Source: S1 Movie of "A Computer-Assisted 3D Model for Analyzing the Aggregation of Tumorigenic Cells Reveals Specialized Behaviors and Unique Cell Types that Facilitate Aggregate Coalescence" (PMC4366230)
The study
The authors embed dispersed human cells, from tumorigenic and non-tumorigenic lines and from fresh tissue, in a clear 3D Matrigel gel. They film them for weeks by label-free DIC microscopy, then use their software, J3D-DIAS 4.1, to rebuild the cell aggregates in 3D at each time point and measure their shape and movement.

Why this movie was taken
It is the non-tumorigenic control, MCF-10A cells (derived from normal human breast epithelium), with no drug or antibody. It is a computer reconstruction, not a raw image. Solid yellow objects are the surfaces of aggregates, traced from DIC optical sections; the yellow is a rendering colour, not a stain. One panel, black background, white perspective grid at the bottom; grid spacing is not stated. The movie covers 72 to 168 h of culture. In the study, z-series were taken every 30 min through 1.5 mm of gel, over a field of about 446 by 335 µm; the exact time between movie frames is not stated. No clock is printed.

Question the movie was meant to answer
How do the size, shape, number and position of MCF-10A aggregates behave in the gel over this period?

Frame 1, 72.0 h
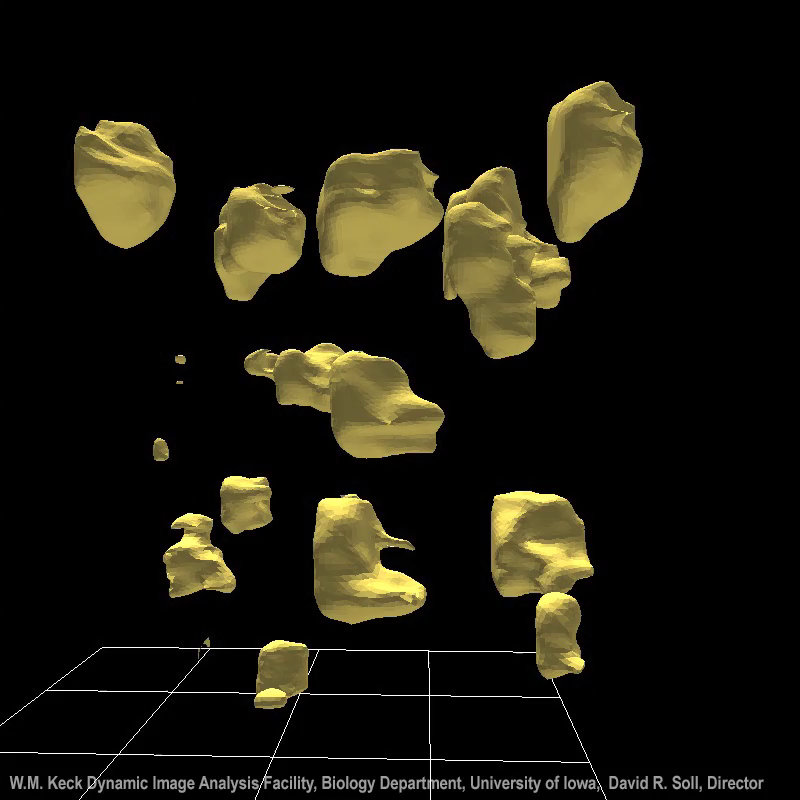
MCF-10A cells are non-tumorigenic human breast epithelial cells, seeded here as dispersed cells in Matrigel, a basement-membrane gel rich in laminin and collagen IV. In other Matrigel cultures, they divide under EGF stimulation, adhere through E-cadherin and read the matrix through integrins. Over one to two weeks they usually build rounded, polarized acini whose proliferation falls as the lumen clears. The same cells can also migrate, so aggregates could enlarge by division, by recruiting neighbours or by fusing. Following each aggregate from 72 to 168 h should help separate these routes and set the non-tumorigenic baseline for comparison with tumorigenic lines.

At three days, the cells already form about a dozen sizeable, mostly separate aggregates spread through the gel, alongside a few tiny bodies that may be single cells or debris. The wide size range suggests that aggregates started from different cell numbers or grew unequally; one frame cannot show whether they are clonal. Several are lobed or irregular rather than spherical, and one bears a thin projection and a thick lobe, possibly cells extending into the matrix. Some aggregates touch or overlap in this view, but actual contact is uncertain. Flat faces partly reflect section tracing, and surfaces cannot reveal lumens or polarity.

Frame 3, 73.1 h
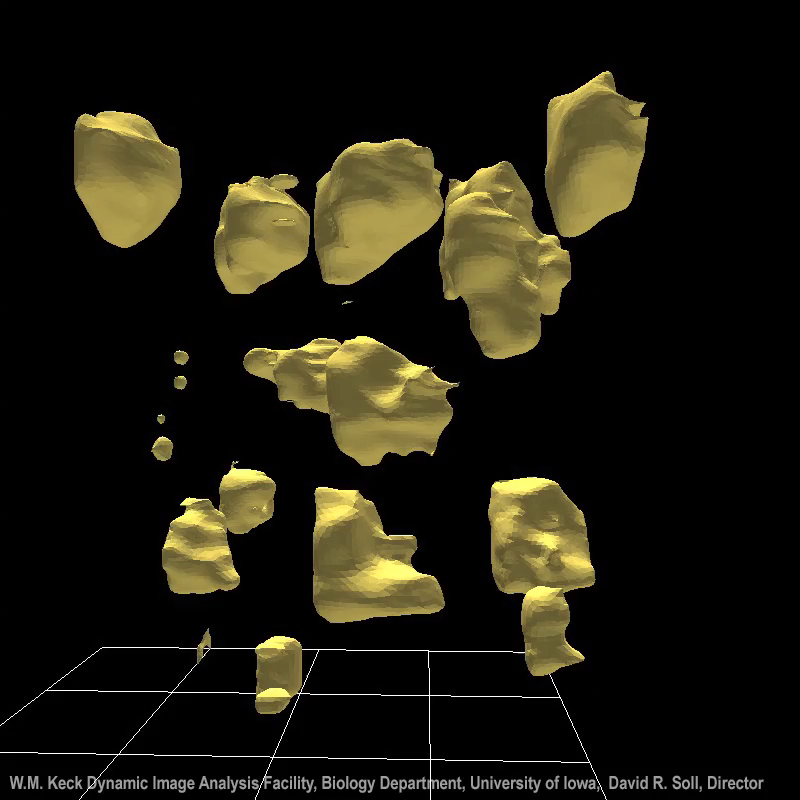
Over this hour the aggregates hold their places in the gel while their edges keep changing shape, and no two clearly merge. MCF-10A cells typically take most of a day to double, so division could add little here. Surface cells pushing out and pulling back actin-based protrusions, or shifting against their neighbours, would fit this speed better.

The lobed aggregate shows it best: its thin projection gives way to a short, broad shelf as the gap beneath partly fills, and its thick lobe reaches farther out. This suggests cells spreading into the notch, although a slender process is easily mistraced in DIC sections. The larger mid-field aggregate also extends a more ragged margin on one side, while its opposite side stays nearly fixed.

The tiny bodies now look rounder and number four instead of three. They may be single cells, but a newly detected body is not evidence of division. Most aggregates also look larger, the lobed one and the mid-field group by more than a fifth in projected area. That is far too fast for growth and probably means the first time point was traced less completely.

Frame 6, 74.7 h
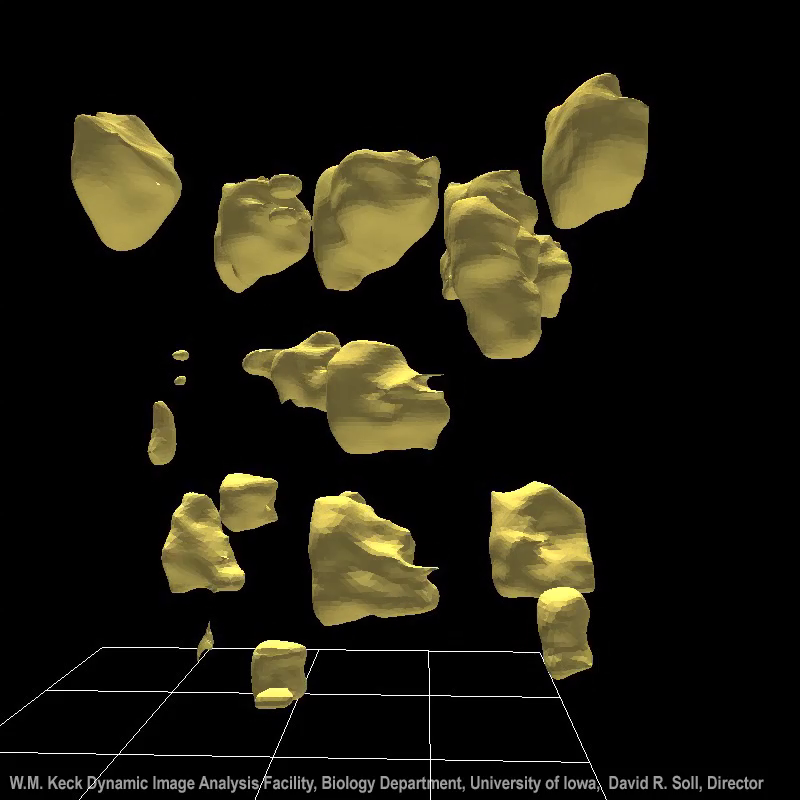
Two of the tiny bodies beside the mid-field aggregates appear to have joined, the first candidate for coalescence in this culture. Within about half an hour a single elongated body spans both their positions, and it persists. They may be two cells that reached each other and adhered, probably through E-cadherin. However, the new body looks larger than the pair combined, so one cell stretching out, or tracing that now captures more of the same cell, would fit too. The other two tiny bodies stay apart.

The small aggregate below the right-hand one shifts by roughly a quarter of its width toward the side where its pointed corner protruded, while larger neighbours hold position. This fits protrusion and traction on the matrix, with the body following.

The lobed aggregate's notch fills, reopens around a thin shelf, then partly fills again, and its thick lobe makes no further advance. My earlier reading of cells spreading into that notch was therefore too strong; reversible protrusion or tracing error fits better.

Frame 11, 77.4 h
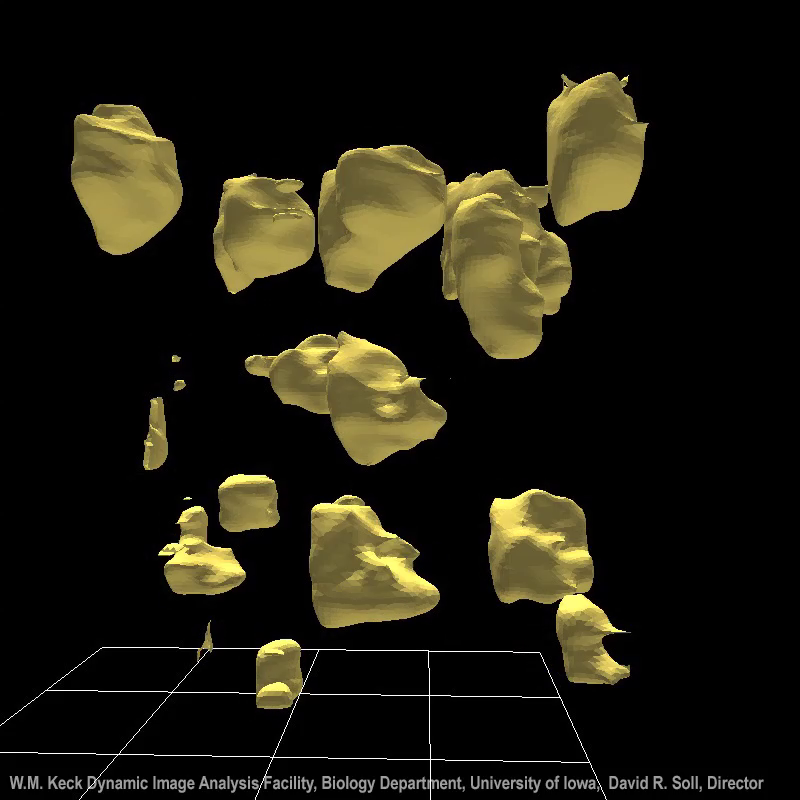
Cells in the upper cluster appear to reach the neighbouring far upper aggregate. A short process arises at the rear of the cluster within about half an hour, by 75.2 h, and spans the gap in this view through 77.4 h. It could be an exploratory protrusion preceding adhesion, but depth overlap leaves contact unproven and the main bodies remain separate. On its other side the cluster's outline also meets the central large aggregate again from 76.3 h, with the same uncertainty.

The small aggregate below the right-hand one keeps advancing the same way. Its foot extends first, the upper body follows gradually, and a thin process now projects from the upper part of that leading side. This persistence strengthens the case for migration by protrusion, integrin-based grip and actomyosin pulling.

The lower-left aggregate progressively narrows into a slim column above a broader base. Its cells may be compacting or rearranging, though poorly traced edges could exaggerate the loss.

The remaining tiny pair joins briefly, then separates, so a traced join alone is weak evidence for adhesion. The earlier elongated body stays single but thinner, leaving coalescence unresolved.

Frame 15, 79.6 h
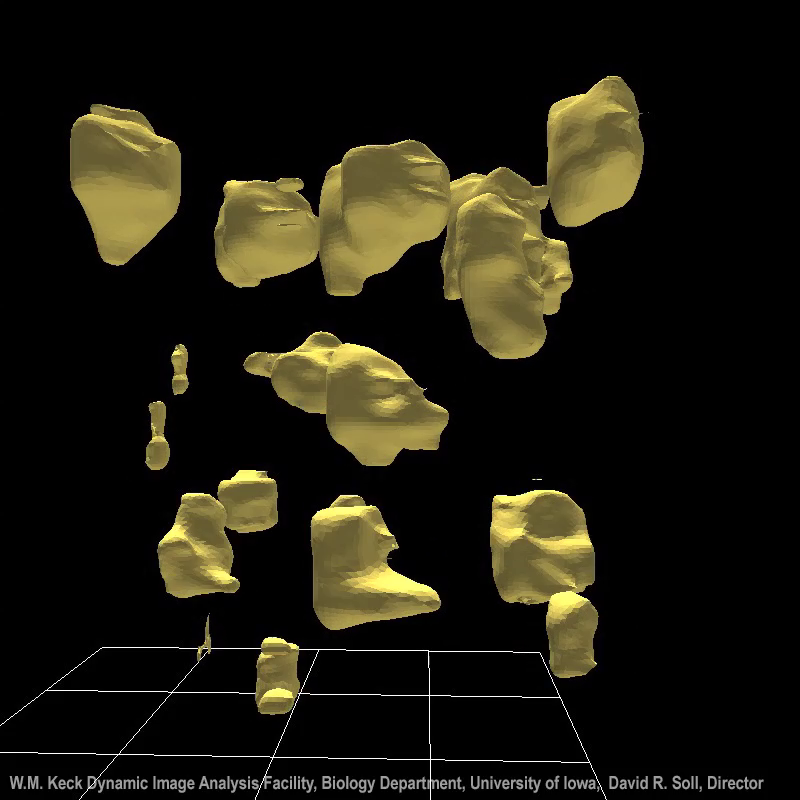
The cells are mostly retracting and reshaping rather than travelling. The small aggregate below the right-hand one loses its thin process within half an hour, then its foot shortens and the body rounds up slightly back from its advance. Probably the leading adhesions let go and actomyosin contraction pulled the front in, so the directed migration I inferred was only a temporary excursion.

The lobed aggregate withdraws its middle shelf stepwise, while its lower lobe keeps its reach and may be better anchored to the matrix.

The lower-left aggregate refills its slim column and now touches its neighbour in this view. Regaining that bulk within two hours is too fast for division. Cells may have spread or rearranged, but recovered tracing is at least as likely, which weakens my earlier compaction reading.

The tiny pair swells and joins again as a dumbbell, now for at least half an hour, so adhesion remains possible. The upper cluster's process also persists, yet the bodies it links do not draw together.

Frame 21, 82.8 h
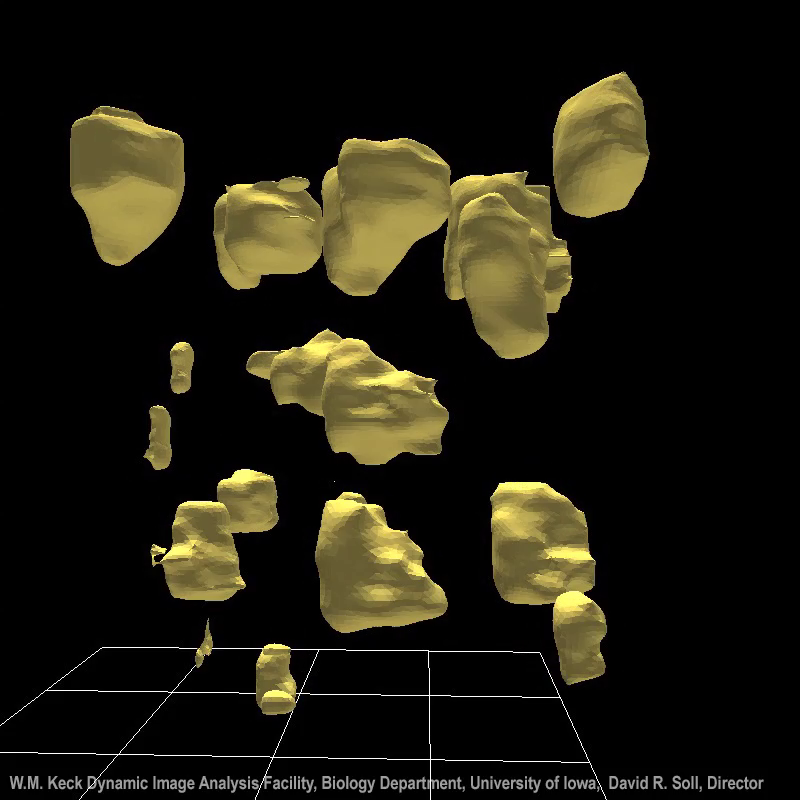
The cells of the lobed aggregate are bridging its notch, apparently from both sides. They send a sharp spike over it and pull it back within half an hour, then a blunter shelf grows out and reaches the lower lobe, and by the end the gap is a nearly continuous slope. Cells probably spread along the two arms and adhered where they met, smoothing the concave surface. This notch has refilled and reopened before, so the closure is provisional, and it is too fast for growth by division.

The cluster's process likewise broadens into a shelf, yet the large aggregate it approached shifts slightly away, which argues against traction drawing the two together.

The small aggregate below the right-hand one extends its foot and then shifts outward again, so my "temporary excursion" may instead be intermittent migration. The lower-left aggregate's spikes come and go, likely unstable protrusions or tracing error.

The tiny dumbbell has stayed joined and evened into a short rod, strengthening the case for adhesion.

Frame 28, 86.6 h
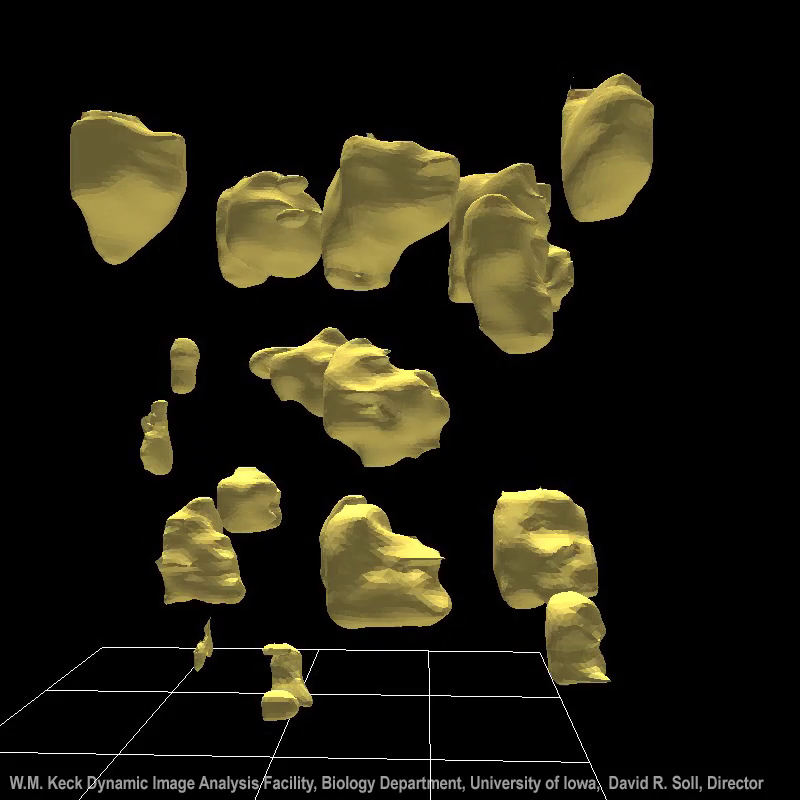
The cells keep remodelling aggregate surfaces without completing a merger, and the lobed aggregate reverses its bridge. Its notch stays filled until 84.4 h, splits into a deep cleft between shelf and lower lobe by 85.5 h, then largely refills by 86.0 h. My idea that cells from the two arms adhered there now looks wrong; reversible protrusion or tracing error fits better.

The central large aggregate in the upper row changes more lastingly. Its outline has met the neighbouring cluster in this view since about 76 h, and by 84.9 h its upper corner reaches farther to that side while its pointed lower end becomes blunt; both persist as its flank hollows. Cells may be redistributing and gripping the matrix at new sites, but true contact with the cluster is unproven.

The small aggregate below the right-hand one extends spikes and loses them by 84.9 h, while its rear edge shifts back. This looks like exploration without net advance. The front-most small aggregate bulges at one lower side as its waist thins, probably cells spreading or rearranging.

The two tiny bodies stay separate from each other, and neither splits.

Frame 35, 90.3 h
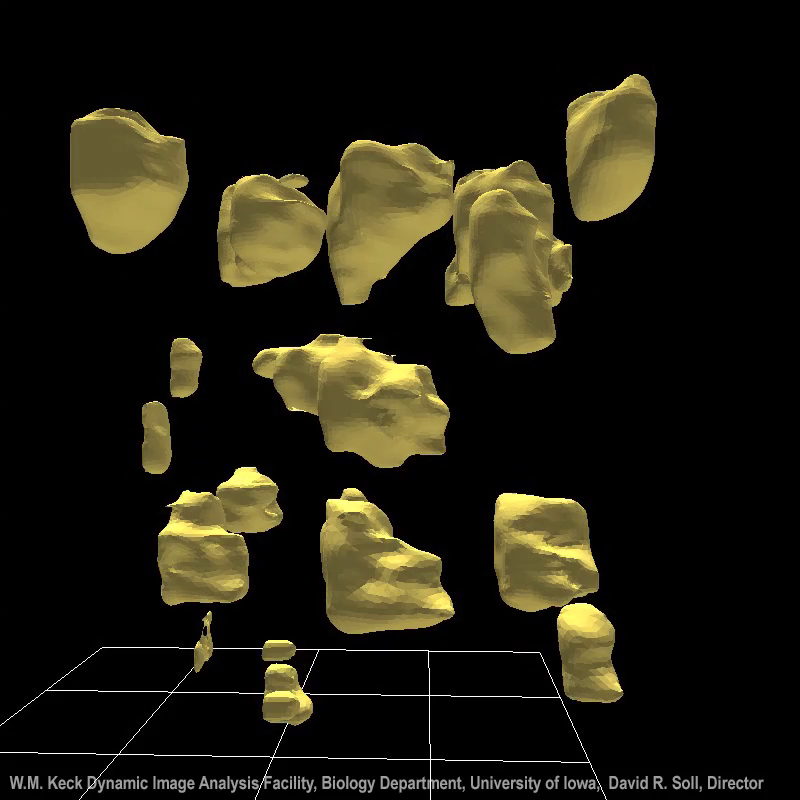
The small aggregate below the right-hand one is migrating again. Its body first slips back slightly, its foot re-extends by 88.2 h, and over the next two hours the whole body shifts outward past its starting place. Foot first, body after fits integrin grip followed by actomyosin pulling, so "exploration without net advance" described only a pause.

The smaller bodies have been enlarging gradually. Since 79.6 h the lower-left aggregate and its neighbour together gained about a quarter in projected area, and the two tiny rods nearly doubled. Proliferation could contribute, although spreading or fuller tracing would look the same.

The lobed aggregate's cleft fills by 87.1 h and stays shallow for over three hours, the longest closure so far. This revives the possibility that cells there adhere, though reversal remains possible.

The central large upper aggregate narrows its blunt lower end to a taper by 88.2 h, then lengthens it; the blunt shape I called lasting was another temporary state.

The front-most aggregate's body shifts sideways and shortens, dropping clear of its flat cap by 89.8 h. The cap and the flat foot keep their places and slab-like shape throughout, so they are probably static bodies beside it rather than cells being shed.

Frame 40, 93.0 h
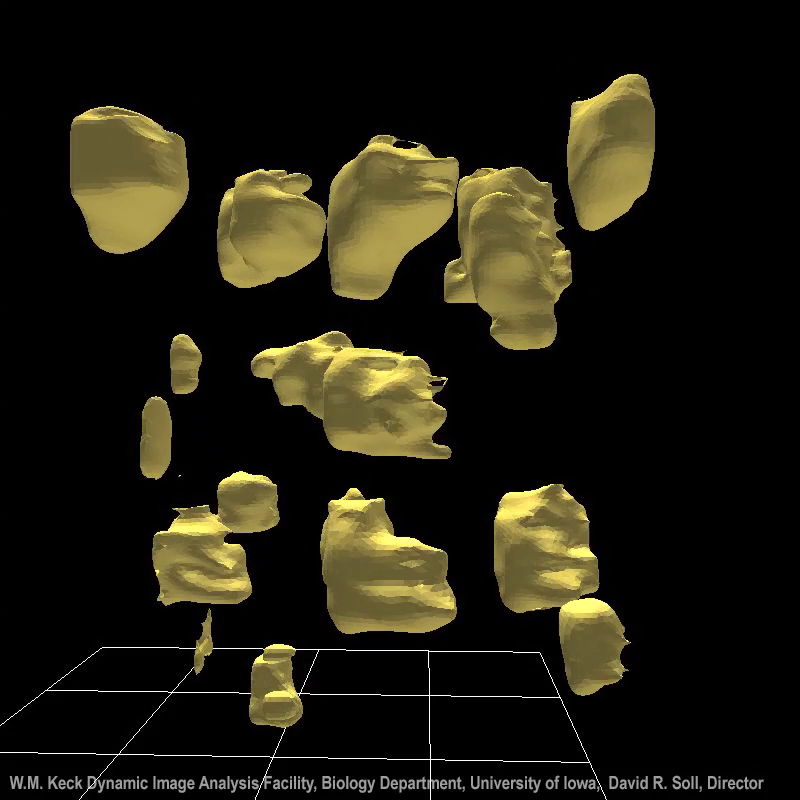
The cells are multiplying their protrusions on surfaces that face open matrix, while the main bodies mostly stay put. The small aggregate below the right-hand one gains two spikes by 90.9 h on the side it has been migrating toward. They vary but largely persist, as the foot shortens and the waist fills. This suggests a lasting front-rear polarity, probing with actin-based processes, without a new step of the body. The larger mid-field aggregate's margin, on the same side, frays into fingers by 93.0 h; the lowest is left when a hole beneath it opens into a notch, although uneven tracing can also fray an edge.

The front-most aggregate's body extends upward and widens again, meeting the flat cap in this view by 92.5 h. The cap itself has not moved; its outline only thins to a sliver at 92.0 h. This supports a static body that the aggregate shortens away from and grows back behind, with cells spreading and retracting rather than detaching.

The lobed aggregate's former cleft has stayed closed for about six hours and its slope has filled into a broad step, strengthening the case for cells spreading and adhering there. The central upper aggregate's tapered end broadens again, another reversible shape.

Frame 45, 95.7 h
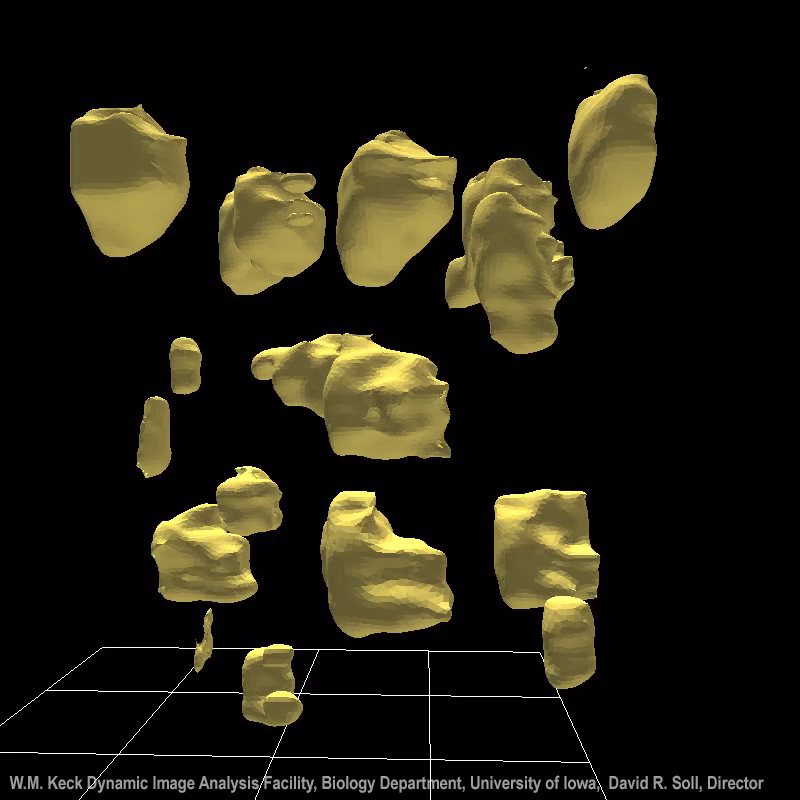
The cells are retracting exploratory protrusions, and the small aggregate below the right-hand one reverses direction. Its two spikes give way to one at 93.6 h and none by 94.1 h; then the body backs up steadily for about 1.5 h, its former front withdrawing farther than its rear advances, leaving it narrower. Front adhesions probably released while actomyosin contraction continued and new grip formed at the rear. The lasting front-rear polarity I inferred therefore looks wrong. It slides farther beneath its larger neighbour, which it already met in this view, but contact in depth is unproven.

The central upper aggregate pulls in its lower end and one flank gradually, and from 93.6 h gaps open to both neighbours. Its outline had met them for about 15 hours on one side and 17 on the cluster's side, so this fits contraction breaking weak contacts, or the end of an overlap in depth. Either way it argues against imminent fusion.

The larger mid-field aggregate's fingers merge into a fuller margin by 95.7 h, although its upper spike flickers meanwhile, so tracing may contribute. The lobed aggregate's cleft stays closed, now beyond eight hours, further supporting stable cell-cell adhesion there.

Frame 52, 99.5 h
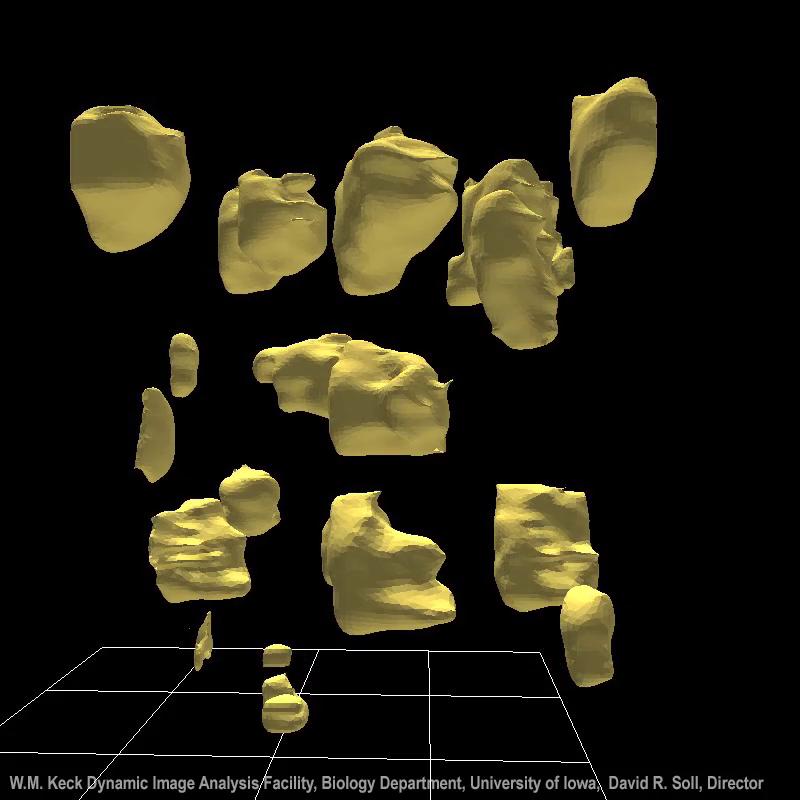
The small aggregate below the right-hand one resumes its outward migration after pausing until about 97 h, so the reversal I described was another phase of stop-and-go movement. It creeps at first, then advances faster after 98.4 h, ending about a third of its width farther out. Its upper body leads while the lower end lags, unlike the earlier foot-first steps. Cells on different parts of its surface probably take turns gripping and pulling on the matrix.

The lobed aggregate's cleft reopens progressively from 98.4 h, leaving two rounded lobes. This weakens my reading of stable adhesion there; any junctions either remodelled or were never continuous.

The front-most aggregate withdraws one flank over two hours, then its top shortens away from the flat cap from 98.4 h and the gap widens. The cap stays where it was, so the body is contracting or being traced less fully rather than shedding cells.

The central upper aggregate re-extends its lower end and narrows the gap to the neighbouring cluster, again without fusion.

